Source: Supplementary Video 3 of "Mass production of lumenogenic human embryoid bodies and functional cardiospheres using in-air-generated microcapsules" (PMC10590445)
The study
The authors use three colliding liquid jets in air to make hollow, thin-shelled alginate microcapsules, enclose human pluripotent stem cells (HES3 embryonic stem cell reporter lines) in them, and expose the resulting cell aggregates to mesoderm and then cardiac differentiation medium. They call the differentiated aggregates cardiospheres.

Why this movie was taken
It is part of the functional testing of the encapsulated cardiospheres. They are loaded with the calcium indicator Fluo-4 AM (green, brighter when calcium rises) and filmed by fluorescence microscopy. The reporter lines also carry NKX2-5-eGFP, which could add green signal; which line is shown is not stated. Two platinum electrodes in a well of a 96-well plate deliver pacing (5 V, 10 ms biphasic pulses). After a title card, the movie covers 0 (no stimulation), 0.5, 1 and 2 Hz; a label gives the frequency. A printed clock reads 00:00:16:07 in the last frame, at 2 Hz; it may restart for each condition, and the unit of its last field is not stated. Scale bar 200 µm.

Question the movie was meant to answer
How does the calcium signal in the cardiospheres behave over time without stimulation and at each stimulation frequency?

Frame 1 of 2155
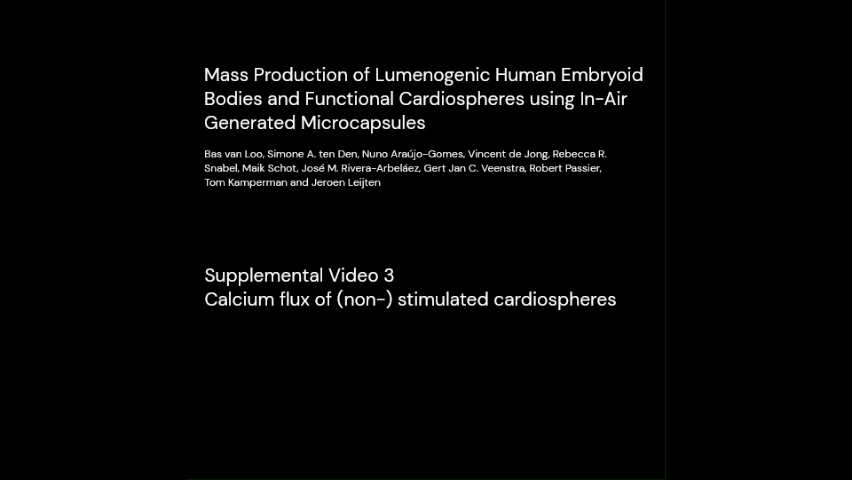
Cardiospheres are small aggregates of cells derived from human pluripotent stem cells inside thin alginate shells and steered through mesoderm toward a cardiac fate. If differentiation has worked, many of their cells are cardiomyocytes. In such cells generally, depolarisation opens L-type calcium channels, and the entering calcium triggers further release from the sarcoplasmic reticulum through ryanodine receptors; myofilaments contract, then SERCA and the sodium-calcium exchanger clear the calcium. Stem-cell-derived cardiomyocytes are usually immature, relying more on calcium entry and often firing spontaneously, while gap junctions let neighbouring cells fire together.

Fluo-4 will report each cytosolic calcium rise as a brightening, whereas any NKX2-5-eGFP would add a steady background marking cardiac identity rather than activity. The unstimulated recording asks whether the spheres have their own pacemaker rhythm, and whether separate spheres keep separate time. Pacing at 0.5, 1 and 2 Hz then asks whether the field pulses capture them: a slow pulse train may be overridden by a faster intrinsic rhythm, and a fast one may outrun recovery of the channels or calcium stores.

This frame is only the title card, announcing calcium flux with and without stimulation, so no cells are visible and their resting calcium, rhythm and synchrony remain unknown.

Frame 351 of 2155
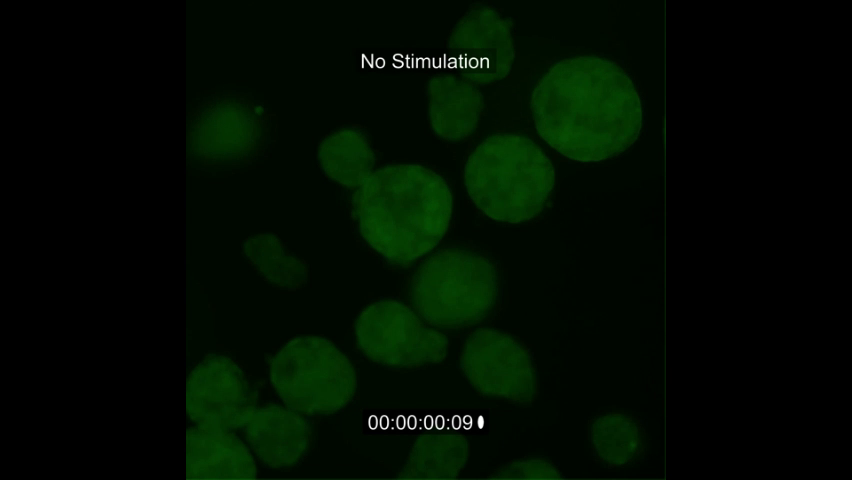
The unstimulated cardiospheres appear for the first time, and nearly all carry a low, fairly even Fluo-4 signal, with no sphere standing out as if caught at the peak of a calcium transient. That would fit cells between beats, with SERCA and the sodium-calcium exchanger holding cytosolic calcium low, but one moment cannot separate diastole from silence, and NKX2-5-eGFP could supply part of this baseline.

The larger spheres are brighter than the small ones and the elongated aggregate, probably because more labelled cells lie in the light path, though dye uptake or cardiac content may also differ. Their mottled interiors suggest uneven loading, mixed cell types or small cavities.

Several aggregates touch, and some are lobed, as if two had merged. Where cells actually join, gap junctions could let neighbours share a rhythm; separated spheres would each need their own pacemaker. Alginate shells cannot be made out, so contact alone does not prove coupling.

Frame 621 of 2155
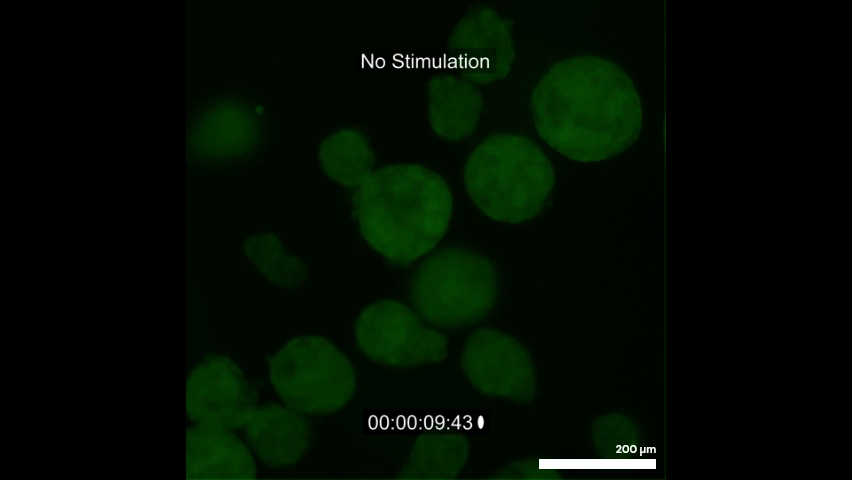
Some cardiospheres are firing spontaneously, each on its own schedule. Without stimulation, the elongated aggregate brightens four times, near 0.8, 3, 6 and 8.5 s on the clock, and the uppermost sphere four times, near 0.6, 2.5, 5 and 8.7 s. The large central sphere fires near 0.6 and 4.2 s, and a small sphere near the scale bar, one at the lower edge and one in the lower-left cluster each fire once. Because neighbours stay steady, these are local Fluo-4 transients rather than lamp flicker, and the slowly changing NKX2-5-eGFP could not produce them. Underneath, probably, immature cardiomyocytes depolarise on their own, calcium enters and is released from stores, then SERCA and the exchanger clear it.

The intervals vary, from about 2.3 to 2.9 s in the elongated aggregate and 1.9 to 3.7 s in the uppermost sphere, so these pacemakers are irregular. The sphere adjoining the uppermost one stays dim each time that one fires, so their contact gives no sign of electrical coupling. The largest sphere and most others stay flat; they are either quiescent or lack a pacemaker of their own.

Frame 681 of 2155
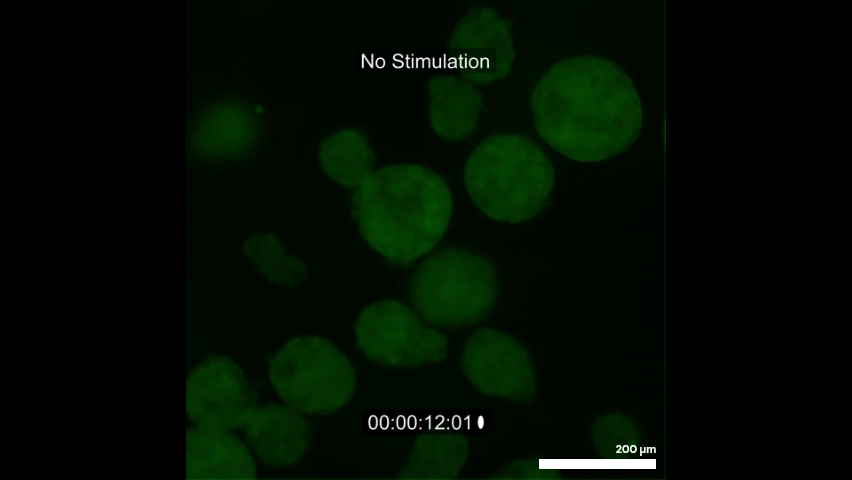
Two cardiospheres fire again without stimulation, keeping up their own rhythms. Near 10.7 s on the clock, the elongated aggregate and, a moment later, the uppermost sphere brighten above their resting Fluo-4 level. Most of the rise fades within about a second and both are back at rest by about 12 s. A fast onset followed by a slower fall would fit abrupt calcium entry and store release, then clearance by SERCA and the exchanger.

The two also fired nearly together near 0.7 and 8.5 s but apart on other beats, and silent spheres lie between them, so the coincidence is probably chance rather than coupling. The sphere adjoining the uppermost one again stays dim, strengthening the case that contact alone is not conducting. In the elongated aggregate one lobe and some bright spots carry most of the signal, suggesting uneven loading or a patchy population of responsive cells. The largest sphere still shows no transient, and the central one stays at rest here.

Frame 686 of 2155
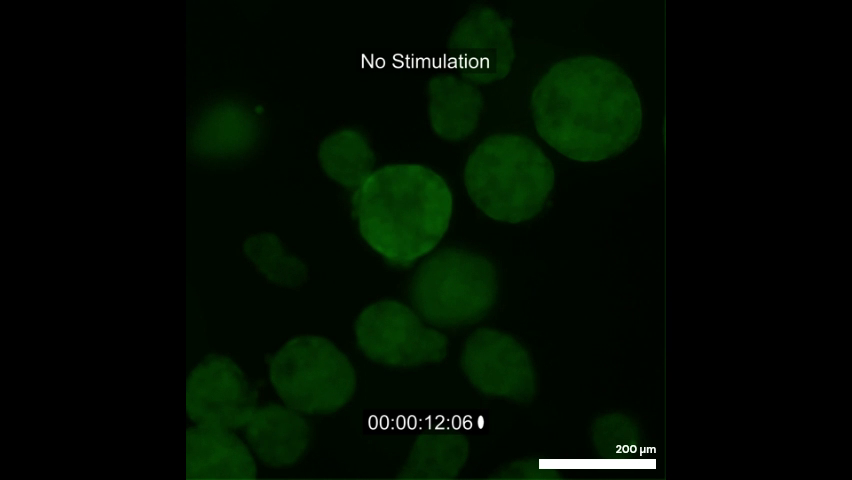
The central sphere, one of the larger ones, fires again without stimulation, about eight seconds after its previous beat. Between 12:01 and 12:06 on the clock, about a tenth of a second at 50 counts per second, its Fluo-4 signal rises from rest across nearly the whole sphere, with no visible travelling front. Such long and uneven pauses (its first two beats were under four seconds apart) fit a weak, irregular pacemaker rather than a steady one.

Such a rapid, sphere-wide rise fits an action potential spreading through gap junctions, with calcium entry and store release in each cell. In coupled cardiac tissue, conduction could cross about 160 µm too quickly to resolve here. The core stays dimmer, perhaps from poorer dye penetration or fewer responsive cells.

The small sphere touching it and the blurred one beside it do not fire, so the beat stays within one aggregate. Its outline barely changes, so contraction is not evident; decay is still to come.

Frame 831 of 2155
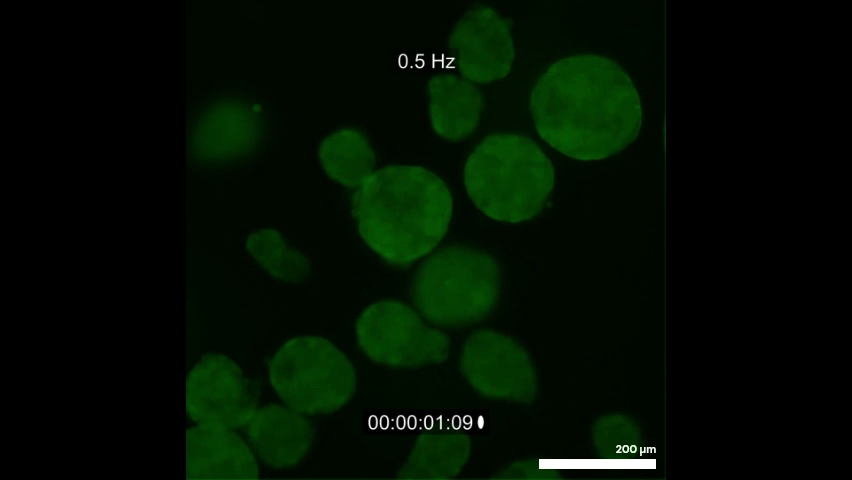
Field pacing at 0.5 Hz now brings separate cardiospheres into step. At 00:15 on the restarted clock most are near resting Fluo-4 signal, yet by 01:09 most have brightened together, including the largest sphere, the one beside the central sphere, and the previously silent neighbour of the uppermost sphere. Those quiet spheres were therefore probably excitable but without a strong pacemaker of their own. The field probably depolarises cells in every sphere at once, opening sodium and then L-type calcium channels, so no contact between spheres is needed. Many quiet spheres already start this recording slightly above rest and sink slowly, as if recovering from an earlier pulse delivered before filming. One shared rise cannot yet prove capture on every pulse, nor exclude direct calcium entry caused by the shock.

Before pacing, the central sphere had relaxed by about 13.5 s and fired again near 14.7 s, the uppermost sphere fired near 12.5 and 14.7 s, and the elongated aggregate near 13 and 15.6 s, when the central one was dim. Their independent rhythms make the new coincidence more telling.

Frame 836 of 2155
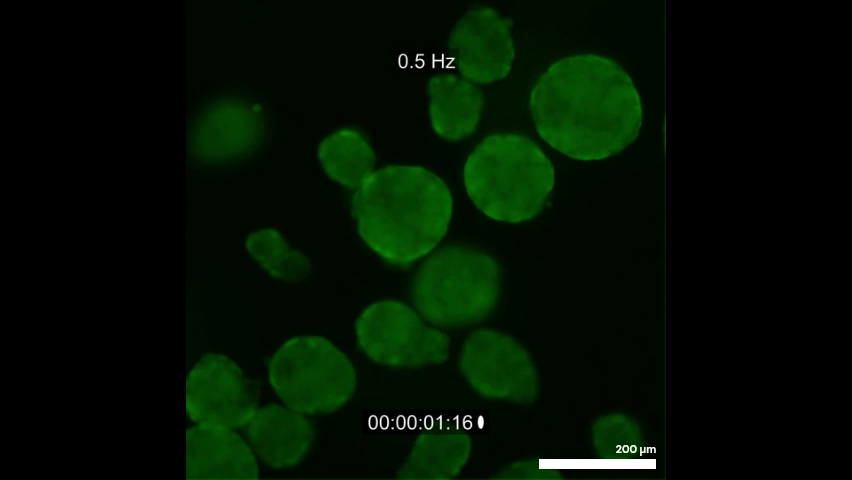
The calcium transient shared by the cardiospheres is still building, so the previous view caught its upstroke rather than its peak. Between 01:09 and 01:16, about a seventh of a second at 50 counts per second, nearly every sphere gains about half of its Fluo-4 rise, including the central and largest spheres, the uppermost sphere and its neighbour, the blurred sphere and one lobe of the elongated aggregate.

That separate spheres climb together supports a common field trigger, though one transient still cannot prove capture at 0.5 Hz. Immature cardiomyocytes generally have few T-tubules, so calcium entering at the membrane reaches the cell interior more slowly, which probably prolongs the rise here. The brightest gains lie in rims and patches, perhaps because surface cells load dye better, although video compression may exaggerate this texture. The outlines barely move, so no clear contraction accompanies the rise.

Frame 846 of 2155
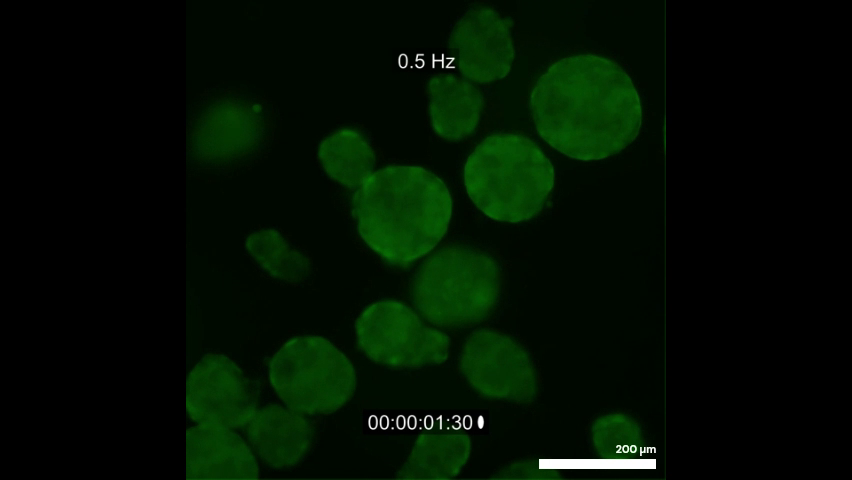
The cardiospheres have passed the peak of their shared transient and are now clearing calcium, at different speeds. The uppermost sphere, its neighbour, the largest sphere and the elongated aggregate dim clearly between 01:16 and 01:30. The central sphere and the one beside it peak slightly later, so they stay brighter, with their rims and patches last to darken. The small sphere near the scale bar brightens further before it turns, so its transient lasts longer than the others.

SERCA and the sodium-calcium exchanger are probably removing calcium as L-type channels close. The staggered decline suggests that the field sets a common start while each sphere's pump capacity, store content and action-potential length set its recovery, though Fluo-4 buffering may slow the visible fall. That the earlier brightening reverses rules out a lasting, damage-like calcium rise. Capture of later pulses remains untested.

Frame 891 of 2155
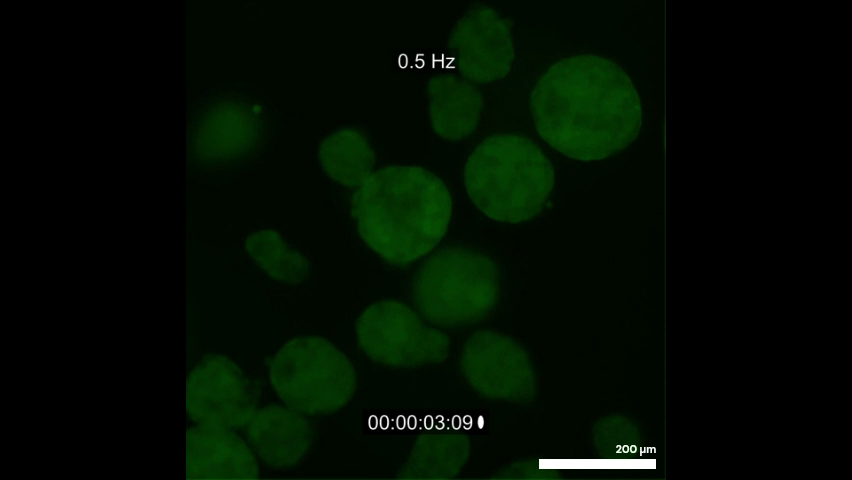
The cardiospheres return to diastole before the next pulse of a 2 s cycle is due, so 0.5 Hz leaves time for calcium to be cleared. Most of the remaining Fluo-4 fall comes between 01:30 and about 02:11, when bright rims and patches fade, then the signal levels off, as expected when SERCA and the exchanger approach resting calcium. The small sphere near the scale bar also dims clearly, confirming that it was lagging.

The blurred sphere is less uniform: a small patch at one edge brightens slightly a second time, near 02:02, while the rest dims, then fades slowly. This is probably a group of poorly coupled cells firing late or on their own; a wave from overloaded stores is another possibility.

By 03:09, two seconds after the previous upstroke was seen, the elongated aggregate brightens while most others stay dim. That may be an early response to the next pulse or its own pacemaker, which fired before pacing. Repeated capture of the group is still unproven.

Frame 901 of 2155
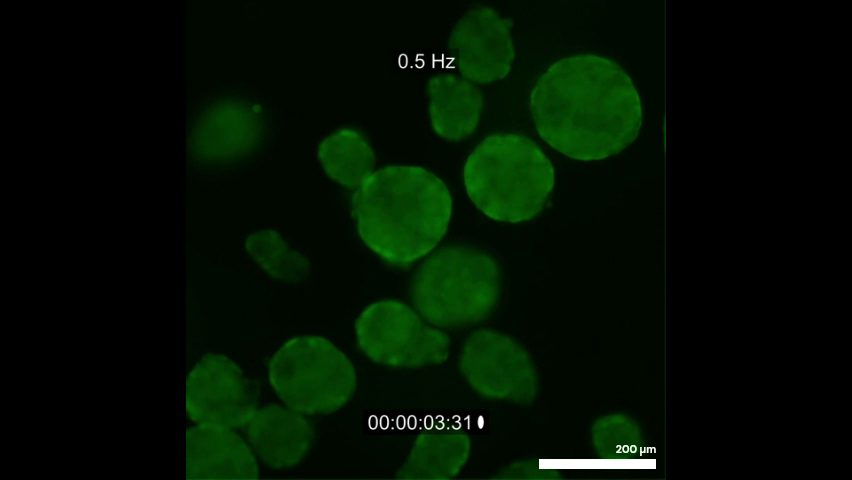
The separated cardiospheres fire together a second time, about two seconds after their first shared transient, the interval expected at 0.5 Hz. This strengthens the case for field capture that earlier notes left unproven, though two beats are still few. The upstroke is steep: most spheres, including the largest, gain most of their Fluo-4 signal between 03:17 and 03:24, as calcium enters and probably triggers store release.

The elongated aggregate leads this time, peaking at 03:17, a seventh of a second ahead of the rest, and it has lost half of its rise by 03:31. It shows no second rise with the group, so its own pacemaker probably fired just before the pulse, which then found it refractory; a quicker response to the pulse is possible too. The pattern of recovery repeats: the uppermost sphere and its neighbour are already fading while the central sphere and the one beside it hold their signal, and the small sphere near the scale bar is again late, still brightening at 03:31. Such repetition points to stable differences between spheres in calcium handling. Rims and patches brighten most again; contraction remains unclear.

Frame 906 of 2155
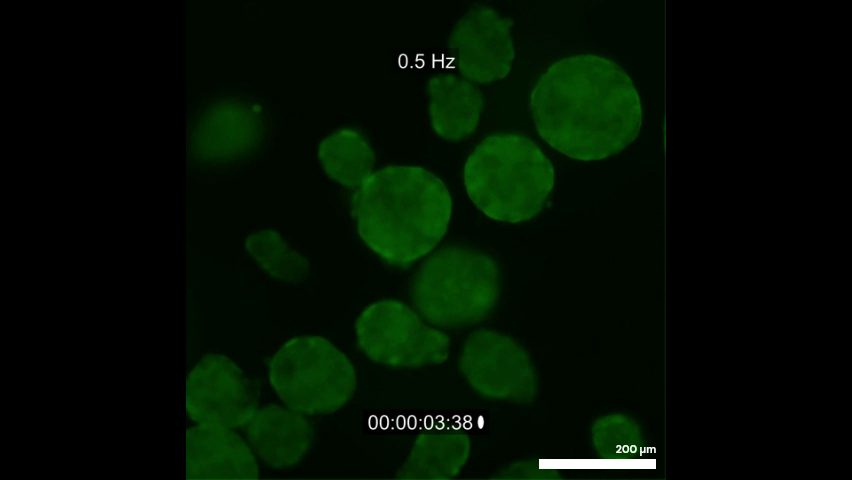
The larger cardiospheres now move from holding their second shared transient to clearing it. Between 03:31 and 03:38, about a seventh of a second at 50 counts per second, the largest sphere, the central one and the one beside it lose roughly a third of their Fluo-4 rise. SERCA and the sodium-calcium exchanger are probably now removing calcium faster than L-type channels and stores supply it.

The fall is uneven within each sphere: the diffuse interior signal fades while rims and some patches stay brighter, so the dim areas between them become more distinct. Cells may differ in clearance speed, or the patches may simply hold more dye or steady NKX2-5-eGFP.

The elongated aggregate, which fired first, is further along in the same decline, whereas the small sphere near the scale bar barely dims, consistent with its late recovery after the first beat. The blurred sphere's edge patch also remained visible early in this decline, but one view cannot show whether it fires late again.

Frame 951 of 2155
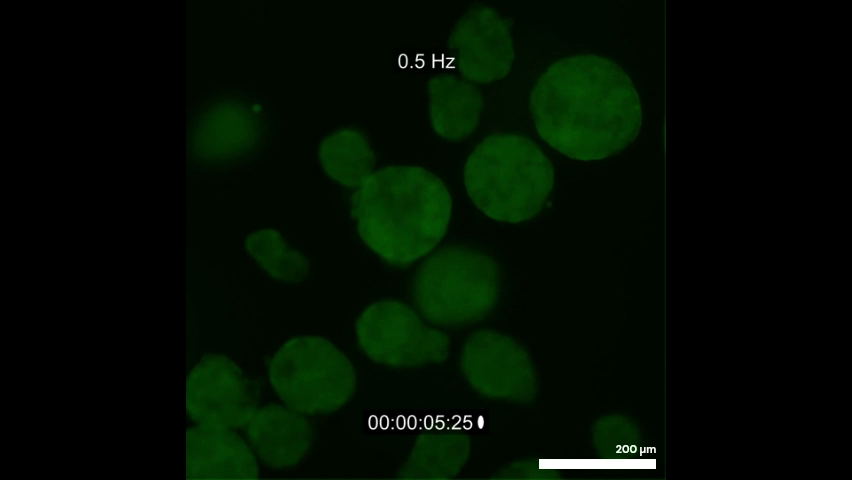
The cardiospheres complete their recovery, rest briefly, then start a third beat roughly two seconds after the second. Most of the Fluo-4 fall comes by 04:19, when bright rims and patches have largely faded. The signal is then nearly flat from 04:31 to 05:11, a real diastole in which SERCA and the exchanger have probably brought calcium back to rest.

At 05:25 the elongated aggregate brightens first and most clearly, while the central sphere, its neighbours and the small sphere near the scale bar have each made only the first part of their rise. The small sphere thus starts with the others; its lateness lies in how long its calcium keeps climbing. The shared timing strengthens the case for capture at 0.5 Hz.

The blurred sphere's edge patch again outlasts the tissue around it, still standing out about a second after the upstroke. This time it only falls more slowly, with no second rise, so slow clearance explains it, and the late flare after the first beat may have been an extra, independent firing.

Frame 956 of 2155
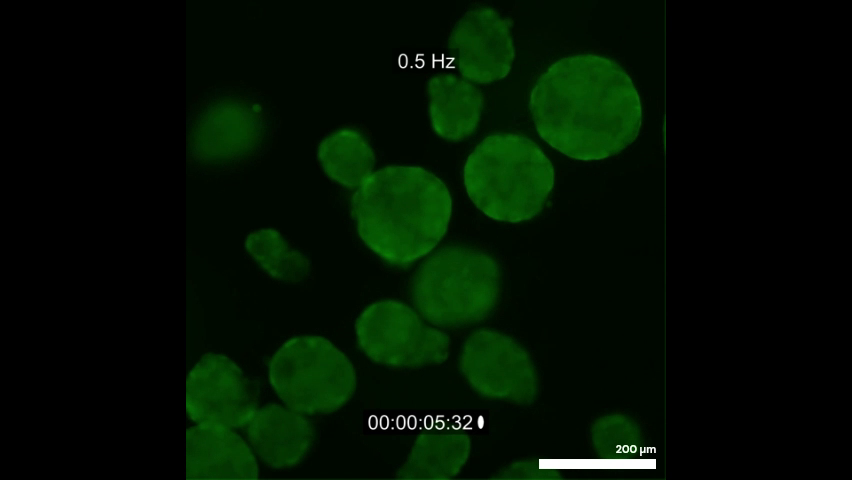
The separated cardiospheres now fire a third shared beat about two seconds after the second, so 0.5 Hz pacing appears to capture most of them beat after beat. Between 05:25 and 05:32, roughly a seventh of a second at 50 counts per second, Fluo-4 rises steeply in the largest sphere, the sphere beside the central one, and the uppermost sphere and its neighbour. That neighbour gave no clear beat before pacing, so its repeated response makes a field trigger more likely than chance overlap of intrinsic rhythms.

Within the large spheres the signal rises in the interior as well as at the rim, with no visible travelling front. This fits near-simultaneous depolarisation by the field, rapid gap-junction spread, or both, followed by calcium entry and probably store release. Rims and patches gain most, while dimmer interior areas persist. The small sphere near the scale bar climbs with the rest but has covered only about 70% of its rise while quick spheres are at their peak, consistent with its longer transient. Contraction remains unclear.

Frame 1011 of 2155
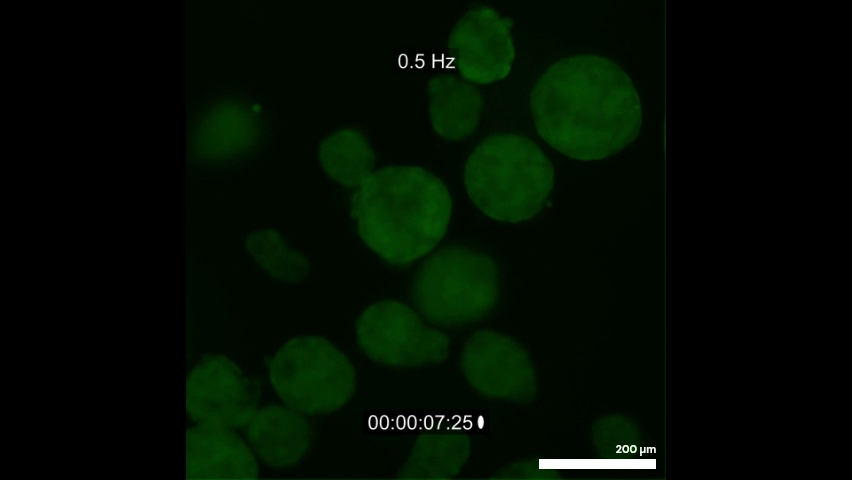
The cardiospheres clear their third shared transient, and most then rest while the uppermost sphere begins to fire alone. The elongated aggregate and the uppermost pair fade early. The small sphere near the scale bar is still near its peak at 05:46 before it falls, its third late recovery. Most of the group's Fluo-4 decline is over by about 06:32 and the signal then stays nearly flat, as expected once SERCA and the exchanger approach resting calcium. The blurred sphere's edge patch again falls more slowly than its surroundings, so its slow clearance recurs with each beat.

At 07:25, two seconds after the third upstroke began, the uppermost sphere is clearly bright, especially at its rim and in patches, yet its adjoining neighbour stays dim, again arguing against conduction through their contact. It may be responding early to the pulse, or its own pacemaker, active before pacing, may have fired just ahead. The elongated aggregate remains dim, so its earlier lead over the group is not fixed. Whether the group follows this pulse is not yet visible.

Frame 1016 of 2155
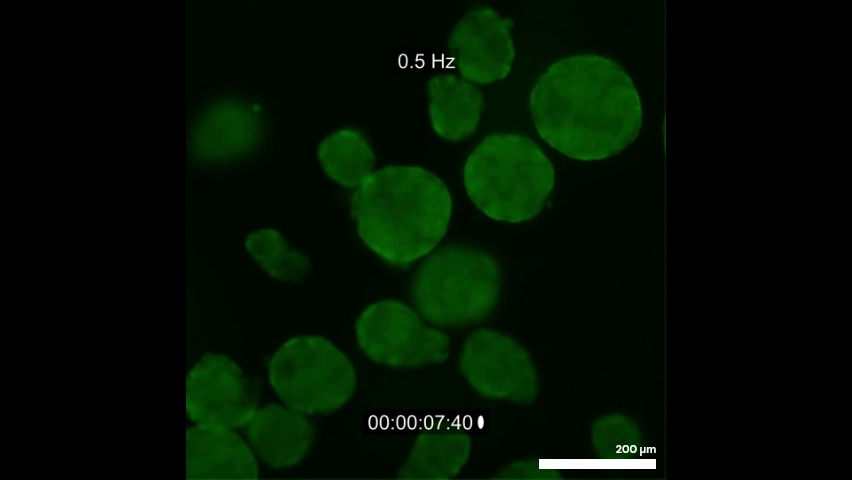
Field pacing recruits every cardiosphere in view into a fourth shared beat, including the uppermost one, which has only just fired by itself. At 07:33 the others are still near rest. By 07:40, about a seventh of a second later, Fluo-4 has risen steeply in the largest sphere, the central sphere, the one beside it, the uppermost sphere's neighbour and one lobe of the elongated aggregate. The interval remains about two seconds, so capture at 0.5 Hz is holding.

The uppermost sphere, past the peak of its early transient by 07:33, jumps again to a higher level at 07:40, in step with the group. Two separate transients make an early response to the pulse unlikely: its own pacemaker probably fired just ahead, and about 0.4 s later its sodium and calcium channels had recovered enough for the pulse to excite it again. The second rise starts before the first has cleared, so calcium from the two beats probably adds up.

The small sphere near the scale bar already brightens clearly; whether it again peaks late is not yet visible. The rims and the patch where the central sphere meets its small neighbour gain most.

